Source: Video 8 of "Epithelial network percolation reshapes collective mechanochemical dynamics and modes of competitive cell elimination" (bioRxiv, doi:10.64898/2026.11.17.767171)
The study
The authors mix control MDCK (dog kidney epithelial) cells with MDCK cells given DNA damage by a 1 h mitomycin C treatment, then washed out, and film how the two populations behave together in a monolayer. Control cells had a DMSO treatment and washout instead.

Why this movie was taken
It is a close-up of control and damaged cells in contact in a live co-culture. Left: phase contrast, with nuclei overlaid in blue. Right: fluorescence of the same field; control cells carry Lifeact-mCherry, which labels F-actin (orange, up to white where brightest). Damaged cells have no actin label, so their bodies look dark, and their nuclei are counterstained blue. Nuclei of labelled cells can also show through the orange. The printed clock runs from -225 to 125 min, about 5 min per frame (71 frames); time 0 is set by the authors from an event in one cell. No scale bar is shown. The exact culture day and mixing ratio are not stated for this movie.

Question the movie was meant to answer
How do the labelled and unlabelled cells behave where they meet, and do the actin, shape, nuclei or position of either change over time?

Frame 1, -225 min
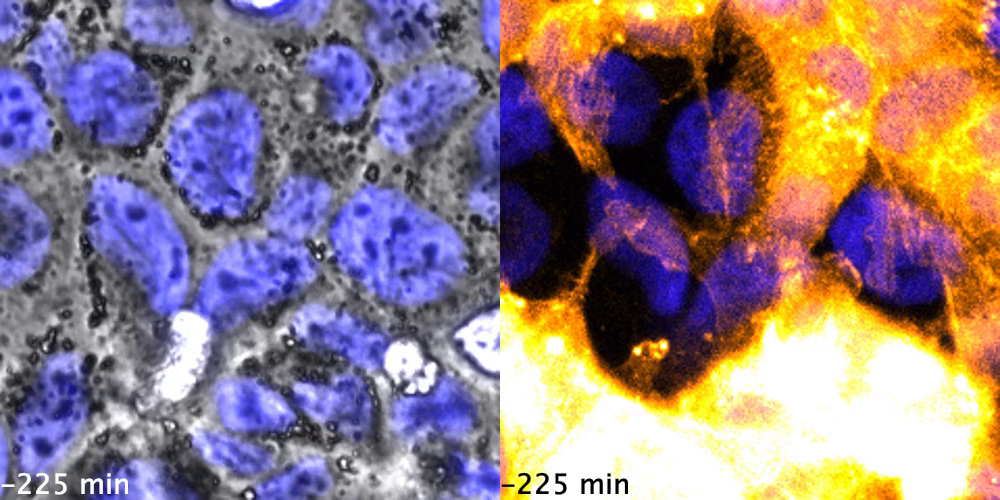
This is a living epithelial sheet in which healthy and DNA-damaged MDCK cells share borders. MDCK cells normally hold together through cadherin junctions coupled to actomyosin, while basal actin protrusions and matrix adhesions let them shift within the layer. Mitomycin C crosslinks DNA; in other work this stalls replication, activates p53 and often leaves cells enlarged and flattened. The co-culture tests whether control neighbours tolerate, displace or remove such cells.

At the start, a group of unlabelled, damaged cells sits partly enclosed by Lifeact-positive control cells, with another damaged cell to one side. The damaged nuclei are mostly large, whereas the control nuclei crowded below are clearly smaller, consistent with growth without division on one side and a compact population on the other.

The border is already intermingled: thin actin-rich strands and faint, streaked sheets from control cells cross the damaged nuclei in projection, so control protrusions probably extend under or over their neighbours; this view cannot say which. An actin-positive cluster within one dark area could be a protrusion tip or engulfed debris. The phase-bright bodies may be dead or extruded cells. The brightest control cells are saturated, so their actin levels cannot be compared.

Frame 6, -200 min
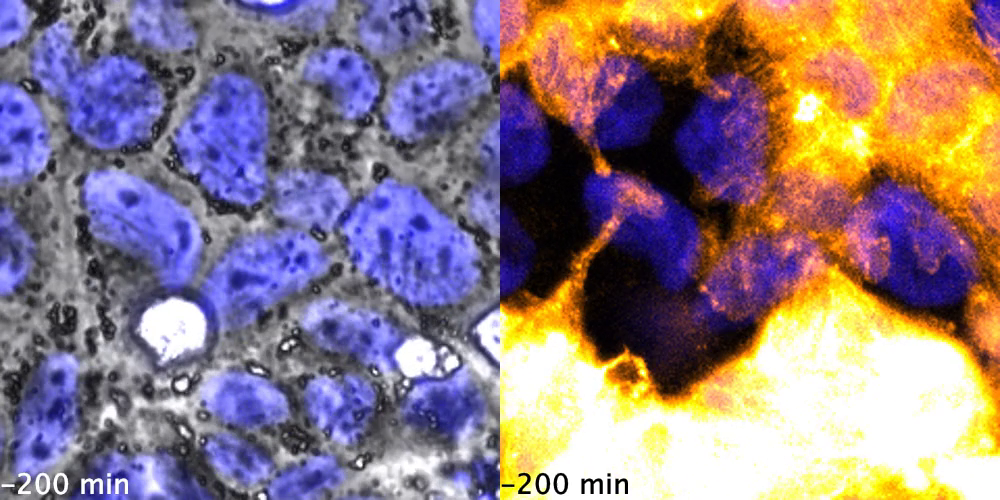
The control cells are actively probing the damaged cells rather than holding a fixed border. The actin cluster noted earlier becomes a broad sheet within 5 min, then short projections, a thin finger and finally a curled ruffle, all rooted at the control edge; this favours a protrusion over engulfed debris. Such rapid turnover is typical of Rac- and Arp2/3-driven actin assembly, though neither is reported here.

Control sheets over the damaged nuclei are also transient. The one over the separate damaged cell largely withdraws by -210 min, then a new ruffled sheet extends across it. Meanwhile the bright control population pushes a wedge between this cell and the damaged group, a more sustained advance that could reflect crawling, crowding or both.

The damaged nuclei stay large and nearly in place, so none of these cells has been lost. A phase-bright body beside them draws in a tail and rounds into a sphere by -200 min, so it is probably a cell that had already left the layer or died; its origin is not shown.

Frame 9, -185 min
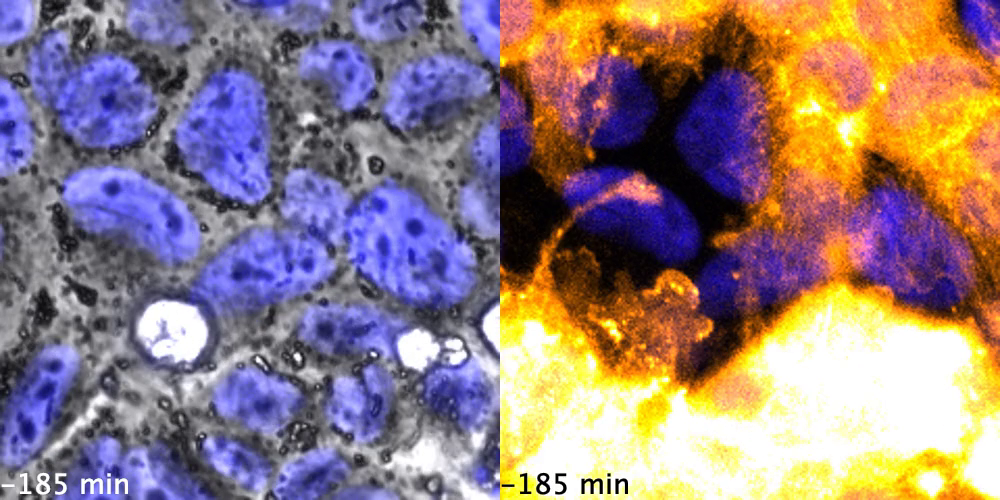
The control cells now turn brief probing into a large advance under or over the damaged group. The curled ruffle at -200 min gives way to a small sheet with a bright tip, then by -185 min a broad, lobed lamellipodium covers much of the unlabelled area, advancing nearly one large nuclear length. Actin concentrates in its folded rims, consistent with branched assembly pushing the membrane forward. Phase contrast shows no matching gap, so it may be a cryptic lamellipodium crawling beneath the damaged cell; the depth remains unproven.

Other contacts are remodelled in parallel. The long strand across the curved damaged nucleus bends but keeps its broad end there, whereas the strand reaching from the opposite side thins and shortens as a sheet grows beside it.

The curved nucleus tilts and shifts slightly away from the new sheet. Pushing, traction or the damaged cell's own movement could explain this. All the damaged nuclei remain large and intact.

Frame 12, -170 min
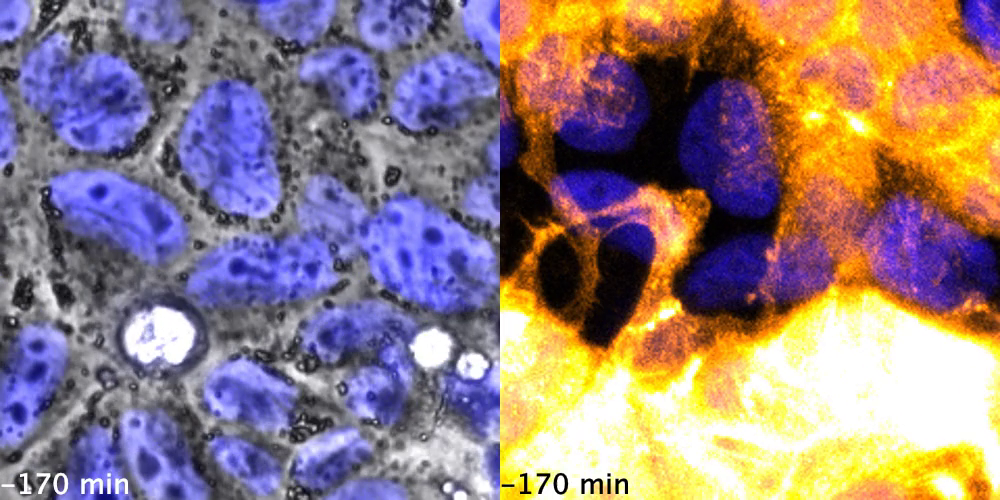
The control cells extend farther across the damaged group, then reshape the new sheet into a network of arms. By -180 min the lobed lamellipodium has become a tongue reaching the curved damaged nucleus. By -175 min it overlaps the older strand, with an actin-rich ruffle at its tip. Behind this front the sheet opens: one hole forms within a continuous part, and a gap left between two lobes is closed off. Both then widen by -170 min, leaving a few actin-lined bands. The front itself slows but holds.

Probably branched assembly drives the advance, while local retraction or actomyosin contraction opens the holes and gathers actin into bands anchored at their ends; myosin and adhesion are not labelled. Whether the overlapping arms fuse or simply cross is unresolved.

Elsewhere, a control sheet withdraws from part of the lower damaged nucleus, so the gain is local. The damaged nuclei shift only slightly and show no fragmentation, so this extensive contact has not yet displaced them.

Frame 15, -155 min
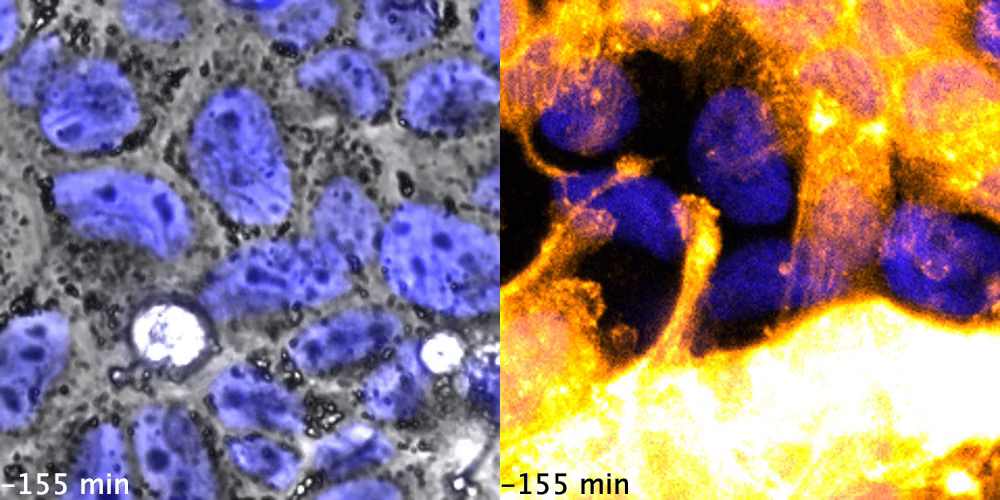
The control cells trade broad coverage for a few thick, actin-rich arms, so their reach into the damaged group persists while the sheet behind it collapses. By -165 min the network has broken down to a thin arc, which shrinks to a fragment by -160 min. The advancing tongue and the older strand separate cleanly, which favours crossing or weak contact over fusion. A ruffled sheet then surges at the tongue's base, and by -160 min it has narrowed into a dense stalk with an actin-rich knot. The stalk persists at -155 min, flanking the curved nucleus.

Probably unanchored membrane retracts while adhesion holds the stalk's tip and contraction bundles its actin; neither adhesion nor tension is measured. A neighbouring control lobe starts ruffling into the vacated area, so protrusion continues as the network collapses.

Control coverage also thins over the tall damaged nucleus and beside the separate damaged cell. The curved nucleus arches slightly more, but the damaged nuclei keep their arrangement, their small shifts mostly shared by the whole field.

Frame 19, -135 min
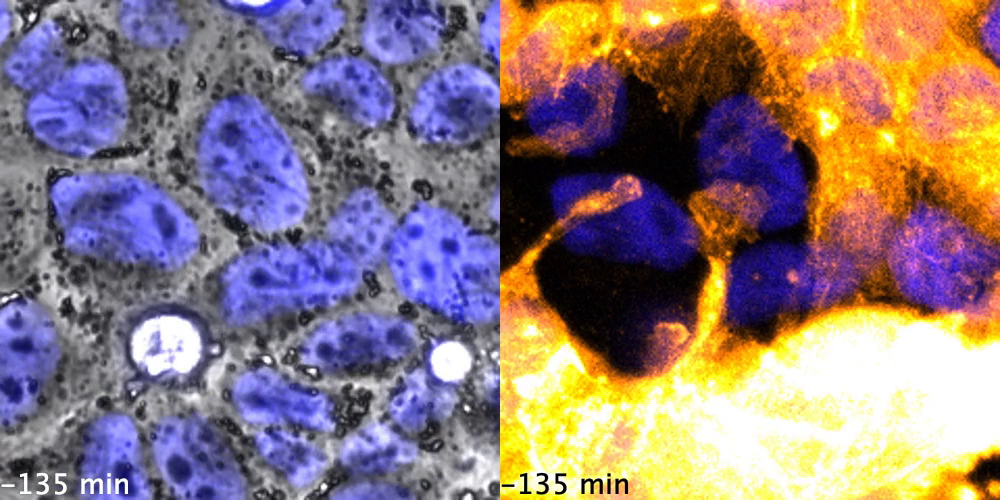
The control cells make another short-lived advance, and the long-lived arms, not the sheet, carry their reach forward. At -150 min the neighbouring lobe surges across the vacated area, raising curled ruffles. It opens at its base by -145 min and has withdrawn by -140 min, leaving a smooth, concave actin-rich edge strung between two arms. That shape suggests a border under tension between adhesion points, though neither tension nor adhesion is measured.

The stalk's tip meanwhile fans into a thin lamella that reaches the tall damaged nucleus by -140 min and spreads over its lower end as the shaft narrows. The stalk is therefore not just a retraction remnant, but can restart protrusion, probably through renewed branched assembly.

The curved nucleus becomes a fuller oval as the sheet withdraws, so its arching was reversible, perhaps because load is relieved. Control sheets spread more widely over the separate damaged cell, shrinking its exposed area, yet every damaged nucleus remains intact.

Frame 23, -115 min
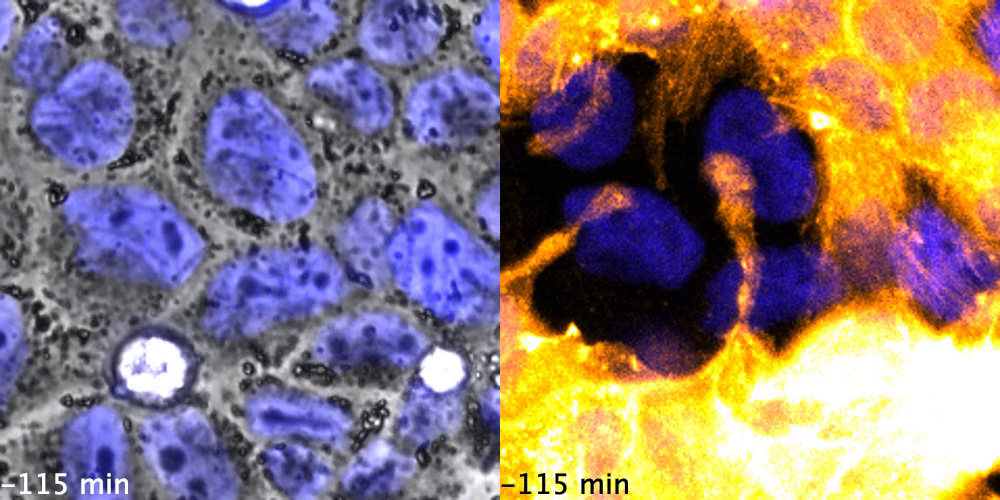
The control cells shift their reach from broad sheets to long, thin arms entering the damaged group from two sides. By -130 min the stalk's fan has advanced about halfway up the tall damaged nucleus. It then stops, narrowing to a club by -115 min as its shaft becomes thin and beaded. The tip holds its place, so adhesion there probably resists retraction while membrane and actin redistribute along the shaft. Opposite it, a control sheet extends a thin finger between the damaged nuclei, mostly by -125 min, and the finger then thins behind a small knobbed tip.

The lower damaged nucleus shifts toward the stalk and comes to overlap it, so the arm is no barrier and must lie above or below this nucleus. The control border between the arms loses its curled ruffle, then resumes irregular ruffling by -115 min.

Part of the separate damaged cell is uncovered again, so the earlier gain was partly reversible. Its nucleus and those of the damaged group remain intact.

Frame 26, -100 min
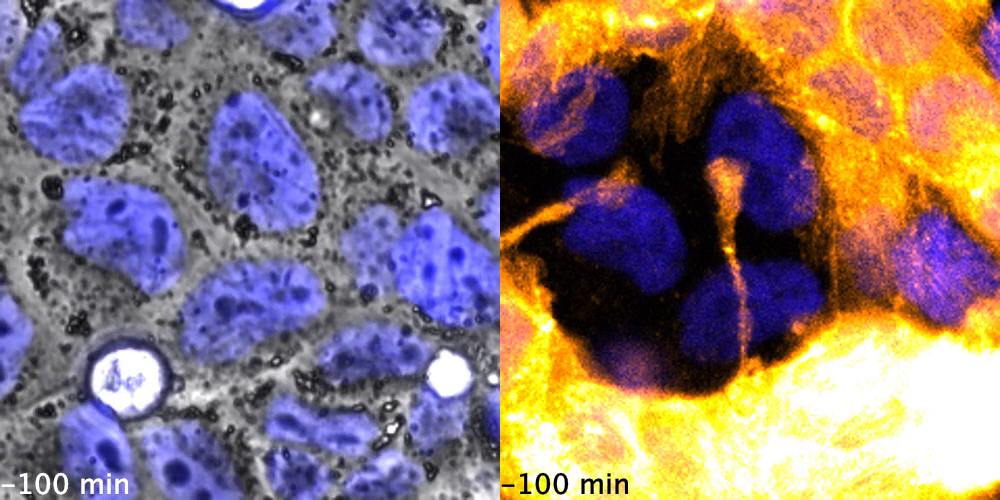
The control cells thin the long stalk into a fine thread while its tip stays over the tall damaged nucleus. The flared base seen at -115 min is gone by -105 min as the control edge draws back to a smooth, concave border, so the shaft lengthens and straightens and its tip narrows to a funnel. This supports an anchored tip and a stretched shaft, though adhesion and tension remain unmeasured.

Protrusion continues elsewhere. The arm across the curved nucleus sends a small fan past that nucleus from -110 min. Near this arm's base, brief ruffles give way to a lamella that fills part of the exposed area by -100 min.

The curved nucleus becomes concave again without a broad sheet over it, which weakens the earlier idea that sheet load alone controls its shape. The lower damaged nucleus moves toward the receding border, yet all stay intact. The phase-bright body drifts with a blurred nuclear signal, probably cell material above the layer.

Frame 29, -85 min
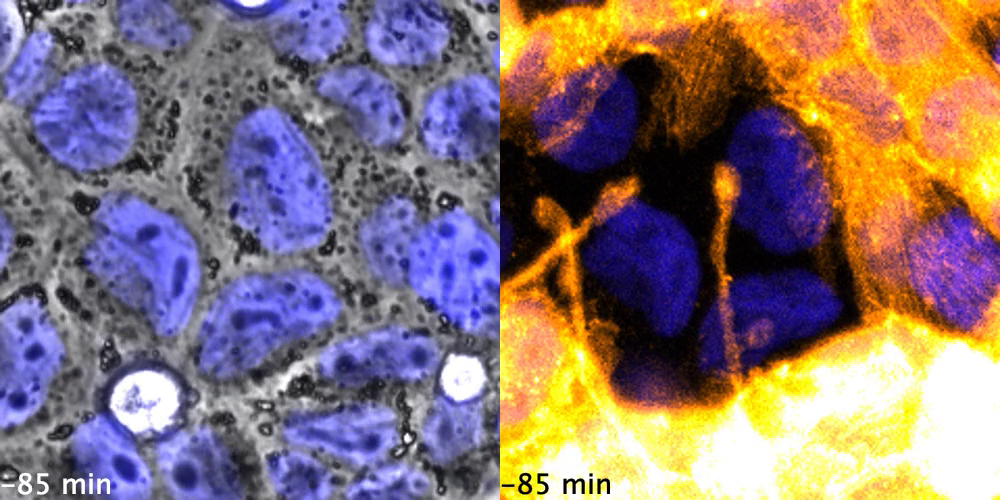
The control cells turn another sheet into an arm, repeating the earlier sheet-to-arm sequence in another place. The lamella beside the arm at the curved nucleus fills the angle between arm and control border by -95 min. By -90 min it opens behind its rim, and a lobe emerges on the arm's far side. By -85 min the rim has become a second, knob-tipped arm crossing the first. Probably its front kept protruding and gripping while unsupported membrane retracted; whether the arms touch or pass at different depths is unresolved.

The stalk keeps its tip, but its fine shaft partly thickens again, so thinning does not commit it to breaking; actin may be redistributing or renewed. A small ruffle at its base grows by -90 min, then shrinks to a ring-like patch over the lower damaged nucleus.

The tall damaged nucleus slides sideways relative to the stalk's tip, now at its edge, arguing against a firm tether between them. All damaged nuclei remain intact.

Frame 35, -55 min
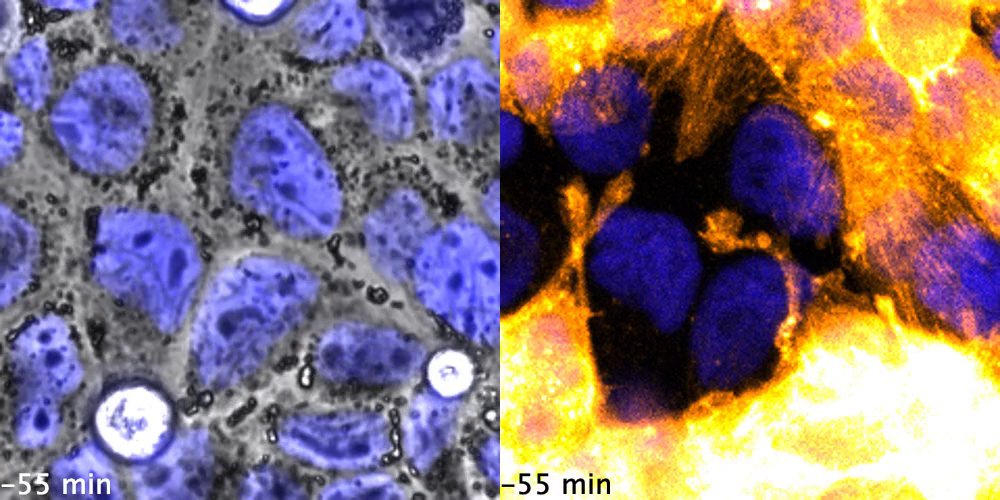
The control cells reroute the long stalk instead of losing it. Its basal ruffle spreads from -80 min into a sheet over the lower damaged nucleus by -70 min. That sheet narrows into branches and then an arm along the nucleus's far side, while the old shaft disappears and the tip draws back, so its grip was not permanent. By -55 min a side arm links the tip, now lobed, to this new route.

The lower damaged nucleus rotates by about 20-25° from its earlier, flatter lie, most of it between -65 and -55 min. This coincides with the arm's relocation, so traction or pushing is plausible, but the damaged cell may turn itself. Beyond it, the control border fills the exposed corner.

The crossed arms draw together at a narrow waist, and a lobe beside them extends, then withdraws by -55 min. Farther away, at the edge of view, a control cell rounds up and from -65 min its nuclear marker spreads through the whole cell, as when the nuclear envelope breaks down; it is probably entering mitosis, though no chromosomes are resolved. The damaged nuclei remain intact.

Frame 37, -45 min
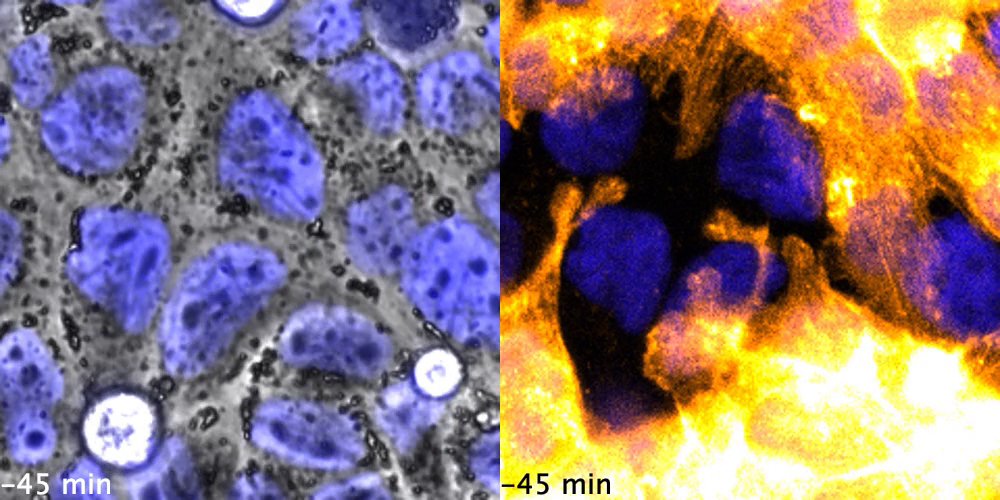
The control cells launch another large advance, this time over or under the lower damaged nucleus. At -50 min only a small lamella emerges beside this nucleus's lower end, while actin thickens along the base of the rerouted arm. By -45 min a broad, lobed sheet covers about half the nucleus and sends out a blunt finger, with a second projection on the nucleus's far side. Most of the advance takes 5 min, so rapid branched actin assembly probably drives it.

The nucleus keeps the angle it reached by -55 min, while shifting and becoming slightly narrower, with a shallow indentation on the side facing the control cells. Its whole outline persists in phase contrast, so the sheet overlaps this cell rather than replacing it. Local load could cause the indentation, but force is unmeasured.

The rerouted arm keeps its lobed tip as the sheet forms around its base. The crossed arms draw into a thicker common stalk with two separate tips. Another control edge spreads over the upper damaged nucleus. All damaged nuclei remain intact.

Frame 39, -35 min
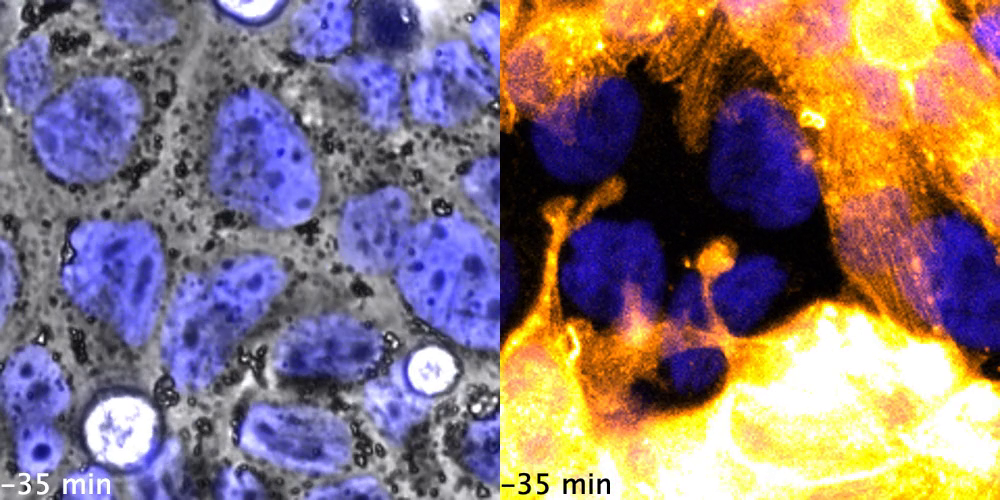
The control cells carry the surge across the damaged group until it meets control cells on the far side, then open the sheet behind its front. By -40 min the sheet reaches the curved nucleus with a curled ruffle, while the opposite control edge throws up its own ruffle. By -35 min the two sides form a continuous band in projection; joining and overlap cannot be told apart. The hole begun at -40 min widens along a smooth, concave control border, again suggesting that protrusion continues ahead while less anchored membrane retracts.

The lower damaged nucleus looks split where the band and arm cross it, but phase contrast shows one nucleus, now more deeply notched. Local squeezing is plausible, though force is unmeasured. The arm keeps its knobbed tip, whereas the projection on this nucleus's far side shrinks to a spike and withdraws.

The distant rounded control cell now has a clear circular actin cortex, strengthening the case for mitosis. No damaged nucleus fragments.

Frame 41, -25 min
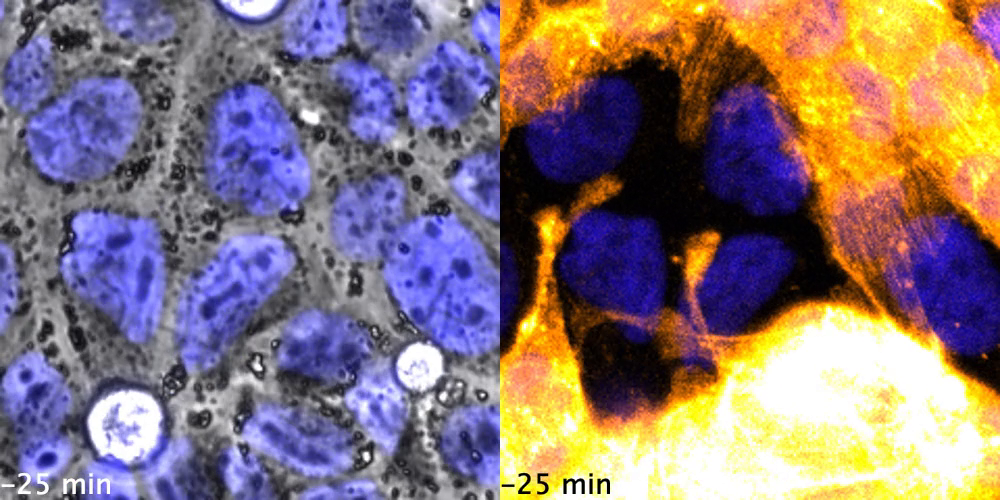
The control cells again pay for reach with coverage, collapsing the middle of the sheet and keeping only its far rim. Most of the opening happens by -30 min, when the hole rounds out along smooth control borders. By -25 min the band is a thin arc at the edge of the curved nucleus, and a narrow gap largely separates it from the far control edge, favouring overlap or weak contact over lasting fusion. Local retraction, perhaps with contraction bundling the rim's actin, would explain this; myosin is unlabelled.

The knobbed arm survives, its round tip drawing out into a wedge beside the lower damaged nucleus. A ruffle near that nucleus's lower end spreads into a small lamella, so protrusion restarts as the sheet opens. The nucleus largely loses its notch, showing reversible deformation, possibly from reduced local load.

The distant control cell loses its round cortex by -30 min, and a nucleus clearly smaller than the one seen before rounding re-forms from the dispersed marker by -25 min. This fits exit from mitosis with one daughter in view and its sister beyond the edge, though no separation is seen.

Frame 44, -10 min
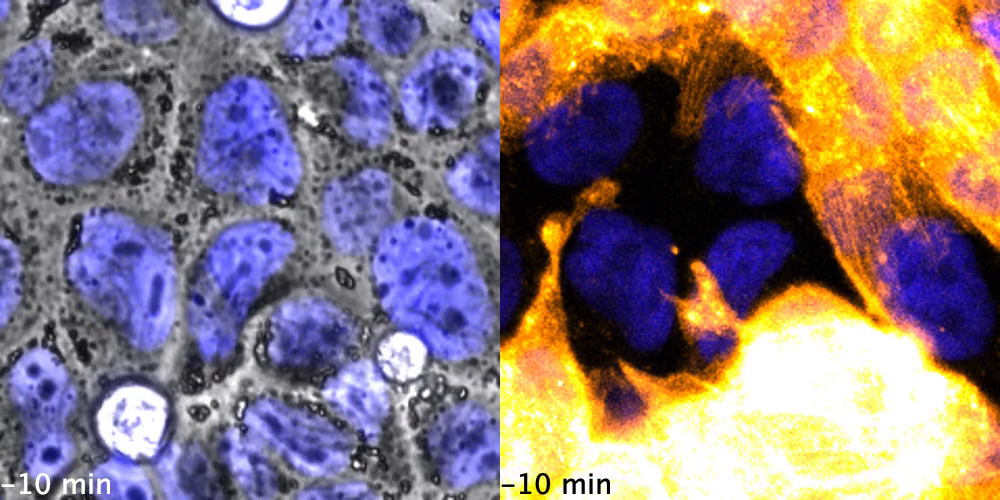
The control cells now pull their farthest reach back and restart lower down. The rim crossing to the curved nucleus thins by -20 min into a thread with a knob beside the far control edge. By -15 min it has recoiled to a branched stub, and by -10 min only a short spike remains. Such recoil suggests that its far grip failed, arguing against lasting fusion there. The knobbed arm also shortens, and its actin gathers into a broad stump, probably through retraction and contraction. Meanwhile a lamella spreads along the lower control border and sharpens to a point, so protrusion is relocated rather than halted.

The curved nucleus lengthens and fills out into the space once crossed by the thread, consistent with relieved load. The lower nucleus bends and becomes constricted exactly where the stump crosses it, leaving a broad end and a small lower lobe joined by a fainter band; phase contrast still shows one nucleus. Local indentation by the stump would explain this, though force is unmeasured, and the nucleus's earlier recovery was temporary. The adjoining control cell gains a rounder outline around a mottled nucleus; this could be early mitotic rounding or bulging, with no chromosomes resolved. No damaged cell is lost.

